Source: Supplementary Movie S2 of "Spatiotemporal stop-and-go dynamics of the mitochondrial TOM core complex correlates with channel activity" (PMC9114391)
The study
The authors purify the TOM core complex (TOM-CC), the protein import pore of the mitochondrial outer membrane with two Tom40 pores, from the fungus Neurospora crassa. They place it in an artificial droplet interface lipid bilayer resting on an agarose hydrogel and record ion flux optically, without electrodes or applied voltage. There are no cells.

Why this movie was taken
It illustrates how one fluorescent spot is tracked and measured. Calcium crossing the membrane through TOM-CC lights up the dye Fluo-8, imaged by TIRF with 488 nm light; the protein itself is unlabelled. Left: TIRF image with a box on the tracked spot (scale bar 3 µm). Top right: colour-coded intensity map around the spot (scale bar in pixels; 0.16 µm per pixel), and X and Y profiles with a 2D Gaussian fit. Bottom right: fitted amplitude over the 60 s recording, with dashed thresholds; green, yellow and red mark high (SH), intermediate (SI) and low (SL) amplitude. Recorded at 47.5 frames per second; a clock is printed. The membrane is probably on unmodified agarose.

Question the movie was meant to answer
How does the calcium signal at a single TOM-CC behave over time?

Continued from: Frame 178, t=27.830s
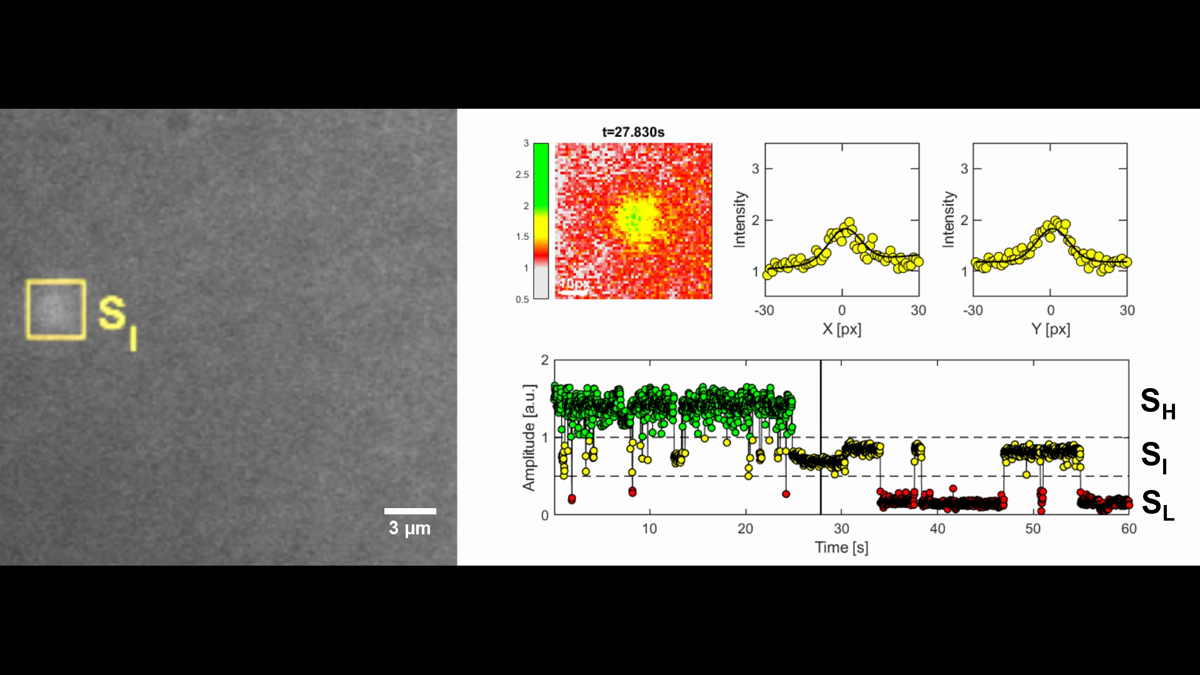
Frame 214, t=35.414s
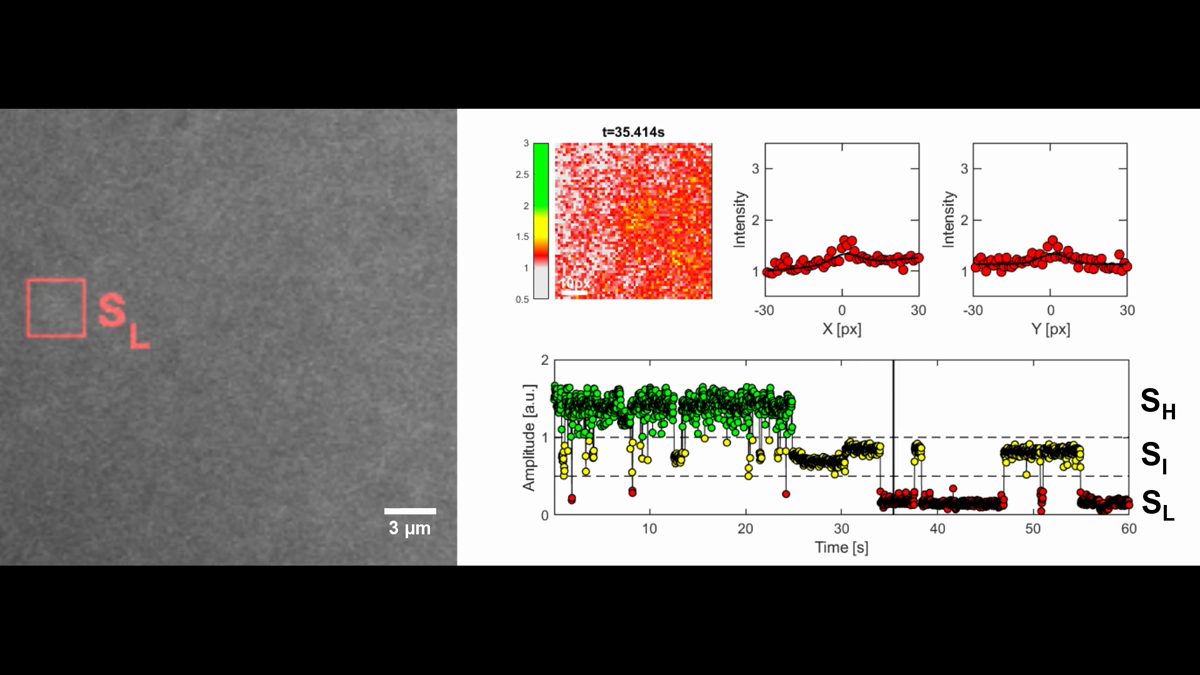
The complex has shut almost completely while still held in place, probably because its second Tom40 pore has closed too. It has stayed put since about 25 s, so here arrest clearly precedes the final closure by some nine seconds. The full-rate trace falls abruptly from S_I to S_L near 34 s; by 34.150 s the calcium peak is nearly flat. Losing flux in two widely separated steps favours two pores gating individually, though a shared constriction with three settings remains possible.

At 35.414 s a weak bump remains close to the old centre, with fitted amplitude near 0.2. It fits an anchored complex with a small residual leak, but so dim a signal is a poor position marker.

Before closing, the open pore stepped up from about 0.65 to 0.85 near 30.4 s without moving. Such an abrupt recovery makes my earlier dye-bleaching explanation for the sag unlikely; a slightly narrowed substate of the open pore, since relieved, fits better.

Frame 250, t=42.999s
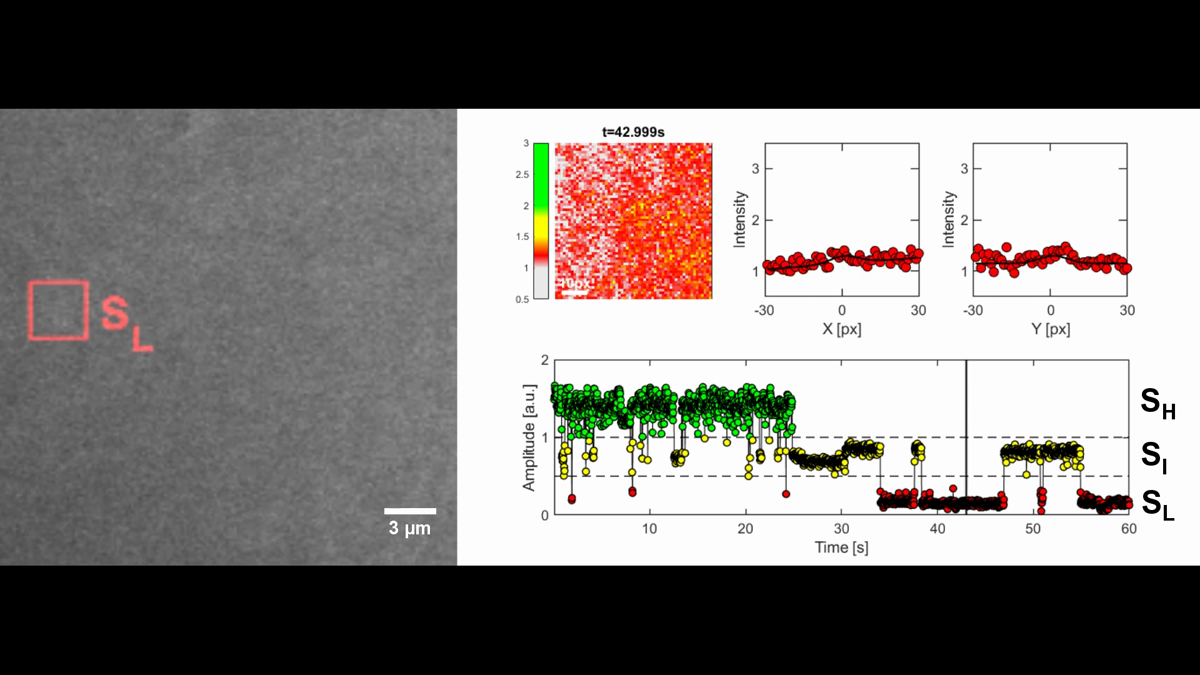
The complex stays caught and nearly shut, but briefly reopens halfway, so S_L is a reversible closed state and not loss of the protein. Calcium flux remains minimal at 36.678 s. At 37.942 s a clear symmetric peak of about 0.8 stands within roughly 0.1 µm of the earlier site, and by 39.206 s it has collapsed again. The full-rate trace gives this opening less than a second, with abrupt edges.

Amplitude returns to its level before closure, as expected if the same Tom40 pore reopens and closes while its partner stays shut. A pore can therefore gate without visible release from the agarose, so arrest does not fix it closed. S_H has not returned since arrest began, so the contact may restrain one pore while the other fluctuates.

From 39.206 to 42.999 s flux stays very low. The fitted centre scatters by up to about 0.7 µm, but averaging these images leaves a faint plume still on the old site. It has about one sixth of the S_I signal, the same shape, and was absent there before the complex arrived. So the scatter is fit noise, and a small residual calcium flux, by leak or unresolved flicker, is likely.

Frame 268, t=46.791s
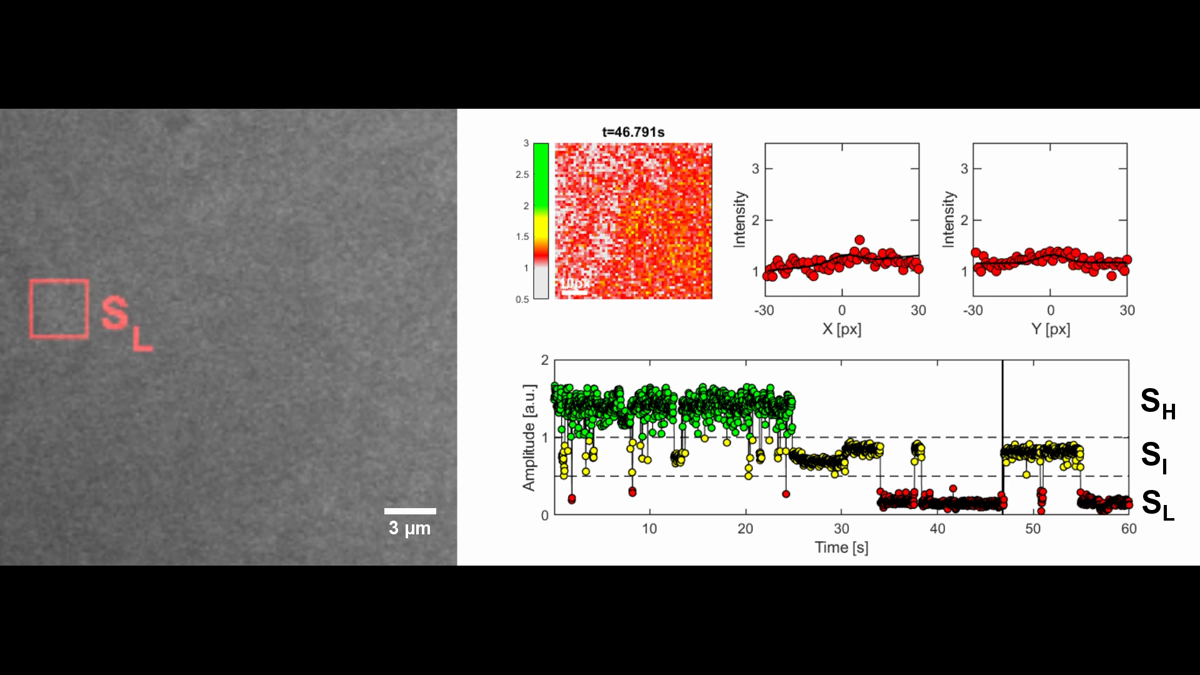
The complex stays in its nearly closed state, probably with both Tom40 pores shut. All images from 42.999 to 46.791 s show S_L, with an almost flat profile. The full-rate trace holds near 0.15 until it jumps to S_I just after this frame, with no upward creep beforehand. That fits a pore crossing an energy barrier in one abrupt step better than one widening gradually.

This closure began near 38.5 s and lasts over 8 s, whereas full closures during free diffusion lasted only a fraction of a second. So arrest probably stabilises the closed state rather than creating it, perhaps because agarose holds a domain that must move for the pore to reopen. With so few long closures, this remains a guess.

The fitted centre shifts by up to about 0.4 µm and returns, but the faint plume, averaged over these images, is still centred on the old site. A small calcium flux therefore seems to continue from a complex that has not left. The place where the pore reopens will be a stronger test of continued arrest.

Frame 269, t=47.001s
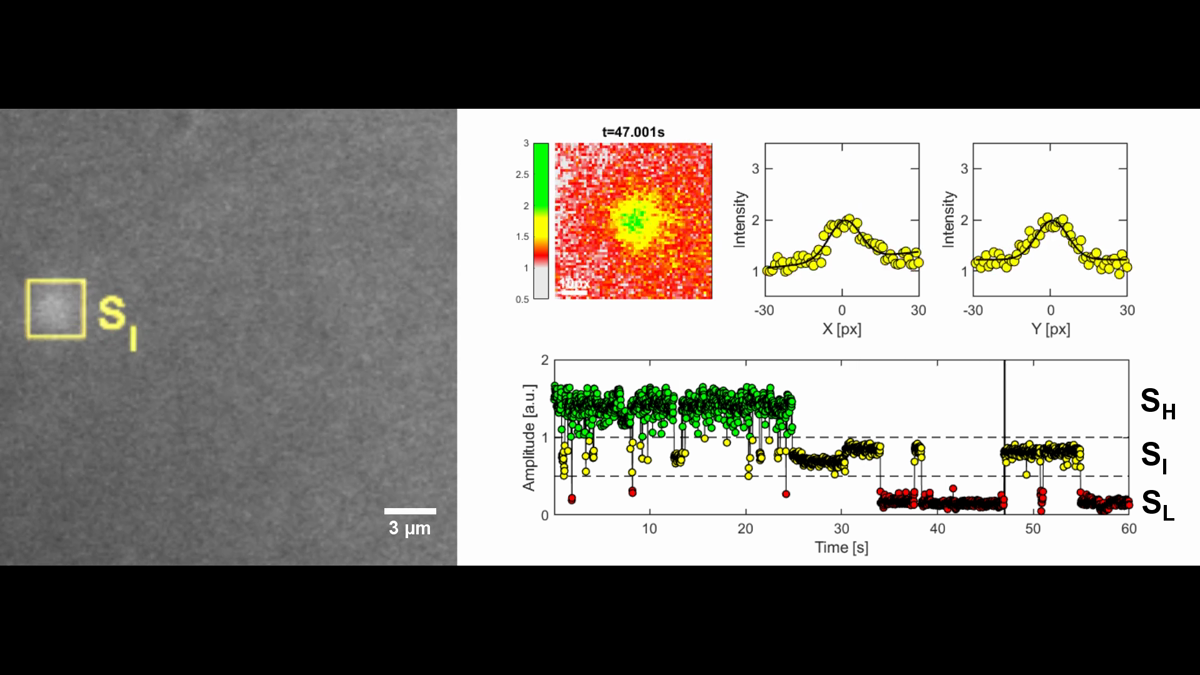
The complex has reopened to half conductance while apparently still held in place, most simply by one Tom40 pore opening while its partner stays shut. Within 0.21 s the nearly flat S_L profile becomes a single symmetric calcium peak, with an amplitude of about 0.8 over a background near 1.2. Calcium and dye cross a micron in milliseconds, so the plume fills almost as soon as the pore opens.

The peak appears within about 0.2 µm of the last fitted centre and within 0.1 µm of the site it held before closing. A free complex would move about 0.7 µm in this step alone and several micrometres in the 8 s of closure. This is the position test I wanted: it supports continued arrest through the dark period, and confirms that the earlier drift was mostly fit noise. A new complex arriving exactly here is unlikely.

The level nearly matches the brief opening near 38 s, so more than 8 s of closure left the pore's conductance intact. Calcium flux cannot show whether the same pore reopened or its twin did.

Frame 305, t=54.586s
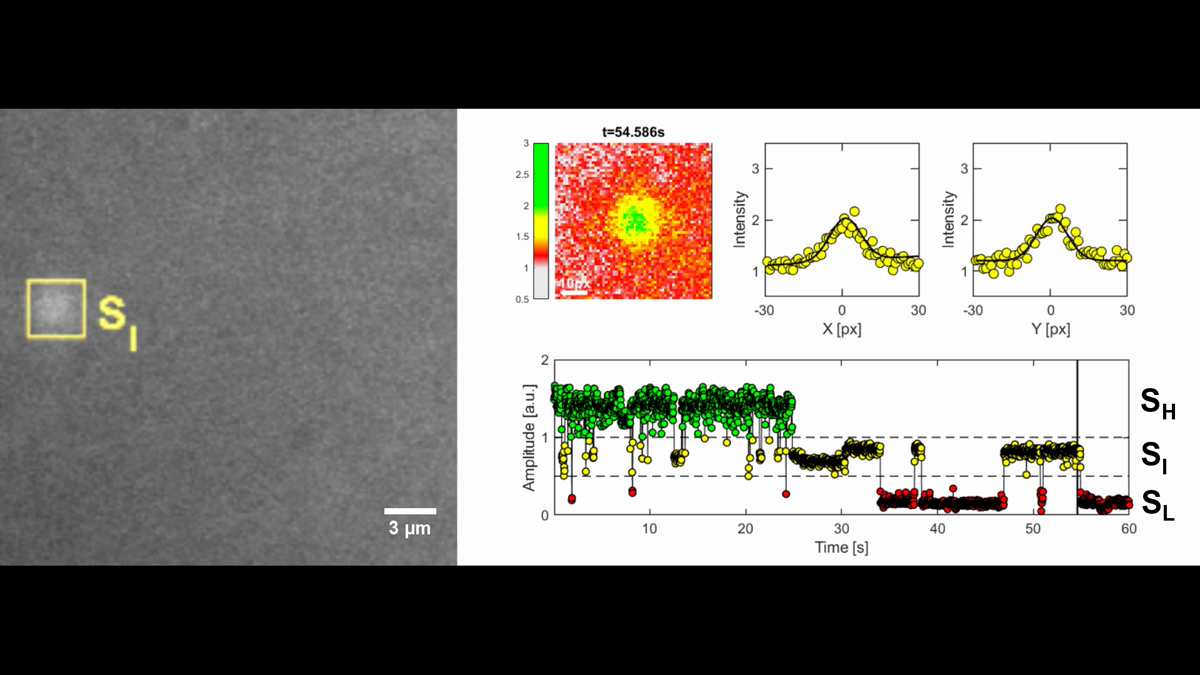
The arrested complex holds its half-conducting state for most of these 7.6 s, probably with one Tom40 pore open and its partner shut. Calcium flux stays near an amplitude of 0.8, apart from one brief closure, seen at 50.794 and 51.004 s and fully recovered by 51.215 s. The full-rate trace gives this S_L visit about 0.3 s. The plume returns to the same place, within about 0.1 µm, so the open pore shut and reopened without visible release from the agarose.

An arrested complex can therefore also leave S_L quickly, so arrest does not set how long a full closure lasts. S_H, however, has not returned in about 30 s, which better supports a contact, or some slow inactivation, keeping one pore shut while the other gates. One image, at 51.636 s, is tagged S_H, but its amplitude is still about 0.85, so it is not an opening.

During the brief closure a weak centred bump of about 0.3 remains in both images, roughly twice that of the longer S_L dwells. It could be a leak through incompletely closed pores, or a rapid flicker averaged within the 21 ms exposure.

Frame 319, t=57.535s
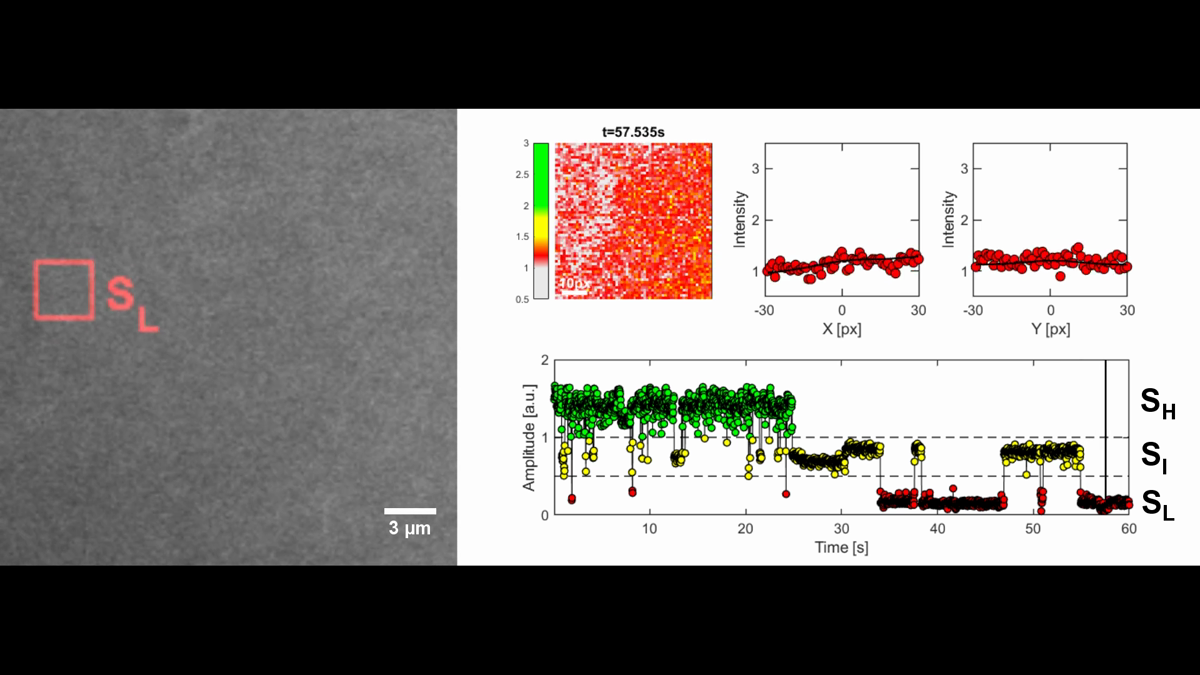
The complex has shut almost completely again, probably because its one conducting Tom40 pore closed while its twin stayed shut. Amplitude falls from about 0.8 at 54.586 s to below 0.2 at 55.007 s, an abrupt edge near 54.9 s in the full-rate trace, with no prior movement. The trace then stays in S_L to 60 s, so this closure lasts at least 5 s. Long closures have appeared only since arrest, although an arrested complex shows brief ones too.

A faint plume of about 0.2 remains on the old site until about 56.9 s, which supports a small leak or unresolved flicker through the arrested complex. Between 57.1 and 57.5 s it fades to less than half, so this residual flux itself seems to vary. The fitted centre then wanders about 1 µm by 57.535 s, but with so little calcium to locate, this is probably fit noise. A trace of signal persists at the old site, which argues against release without excluding it.

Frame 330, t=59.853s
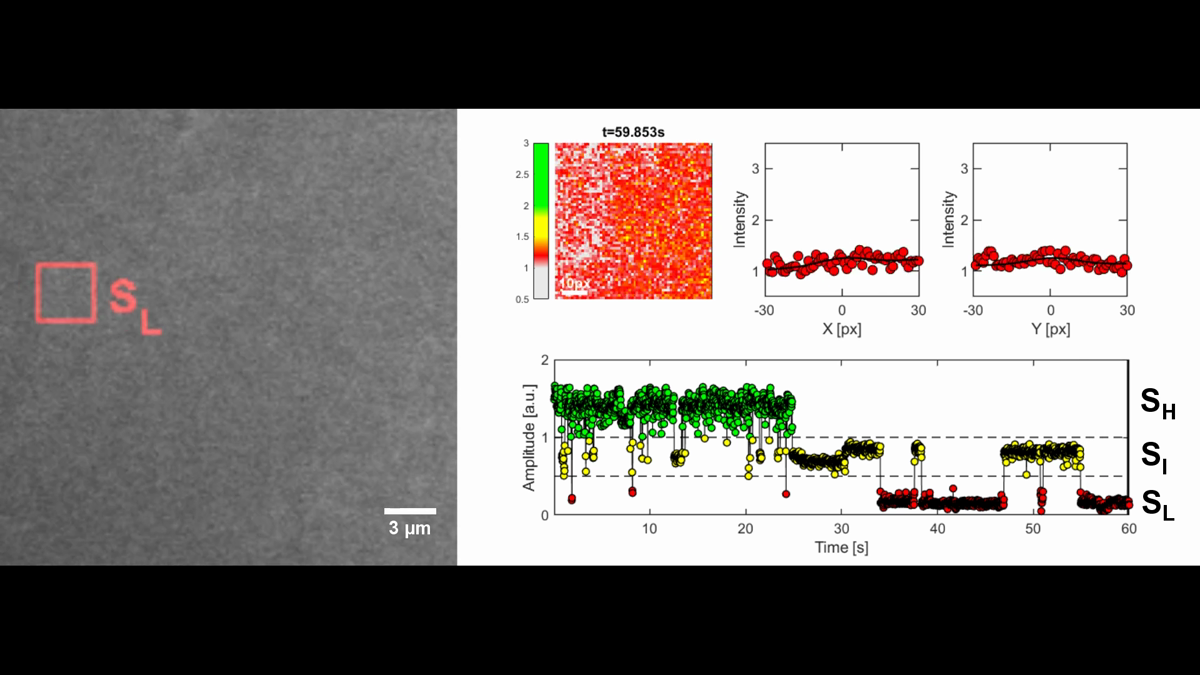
The complex ends the recording in S_L, with both Tom40 pores probably still shut; this closure has lasted about 5 s and its true length is unknown. It has probably not been released. From 57.956 to 59.642 s a faint plume of about 0.2 is back on the old site, within roughly 0.3 µm, against about 0.7 µm expected per 0.2 s of free diffusion. The fitted centre lies off by about 1 µm only at 57.5–57.7 and 59.853 s, when the profile is flattest, so those shifts are most likely fit noise. The membrane here showed no such plume before the complex arrived, so uneven background does not explain it; a small calcium leak or unresolved flicker does.

Over the minute, then, one complex switched reversibly among three permeabilities, as expected from two pores. It mostly diffused in S_H, but showed only S_I and S_L in the long arrest after 25 s. A shorter stop near 13 s also came with S_I, while one near 7 s stayed in S_H and a few brief closures came without any stop. So the link to agarose contact is good but not strict. Whether the lasting arrest or the loss of S_H came first remains unresolved.

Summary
The TOM core complex is the mitochondrial outer membrane's protein import gate, built around two Tom40 pores. Here a single complex, inferred from one point-like calcium source, diffuses in an artificial bilayer at about 0.7 µm²/s. Calcium runs down its gradient through open pores, and Fluo-8 reports the flux. Until about 25 s the complex mostly stays in S_H (amplitude about 1.4), probably with both pores open, while wandering many micrometres. It stops from 7.0 to 8.0 s with flux down only 12%, then closes for a moment as it leaves. It stops again from 12.6 to 13.4 s, this time in S_I (about 0.7). Other closures, to S_I or for moments to S_L near 2, 8 and 24 s, are brief.

Just before 25 s it drops to S_I and stops for good. It shuts to S_L near 34 s, reopens halfway for less than a second near 38 s, then stays shut until 46.8 s. It returns to S_I at the same site, closes for about 0.3 s near 50.9 s, and enters S_L from 54.9 s to the end. S_H never returns.

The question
The movie answers it clearly for this one complex: its calcium signal switches abruptly and reversibly among three levels, with no applied voltage. The frames at 0.021, 6.763 and 21.931 s show S_H; 0.864, 12.872 and 27.830 s show S_I; 35.414, 46.791 and 59.853 s show S_L. The pair at 46.791 and 47.001 s catches a single opening step. S_I is roughly half of S_H, as expected from two pores gating separately. A shared partial constriction would also fit: in simulations, narrowing both Tom40 pores cut cation flux by about 50% [PMC12648644]. The mechanism is therefore only partly answered, and one complex over one minute cannot give typical dwell times.

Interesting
1. Arrest goes with reduced flux, but not strictly. The stops near 13 s and after 25 s begin within 0.2 s of S_I; the stop near 7 s stays in S_H, and some brief closures come without a stop. Contact with the agarose, perhaps through Tom22, might close the pores, or closure might favour contact. In companion recordings, moving complexes are marked S_H and trapped ones mostly S_I or S_L, with many trapped on nickel-modified agarose. Tom40 without its partners is reported to stay mostly open [PMC12648644]. Confidence is good in the association and low in order. Test: follow the start of many stops at full rate, and remove Tom22's exposed domain.

2. The arrested complex steps from about 0.65 to 0.85 near 30.4 s without leaving S_I or moving. The open Tom40 pore may have conductance substates, or its twin may have opened to a different degree. The step is clear; its meaning is uncertain. Test: look for matching levels in single-channel electrical recordings and in complexes with locked pores.

3. A faint plume persists through most of S_L at the arrest site, about one sixth of the S_I signal. It has the same shape and was absent there before the complex arrived, so uneven background does not explain it. It fades by half or more just after 34.2 s and near 57.4 s. Closed pores may leak, or flicker faster than the 21 ms exposure. Confidence is good that flux remains and low about how. Test: image faster, and compare with locked-shut pores.

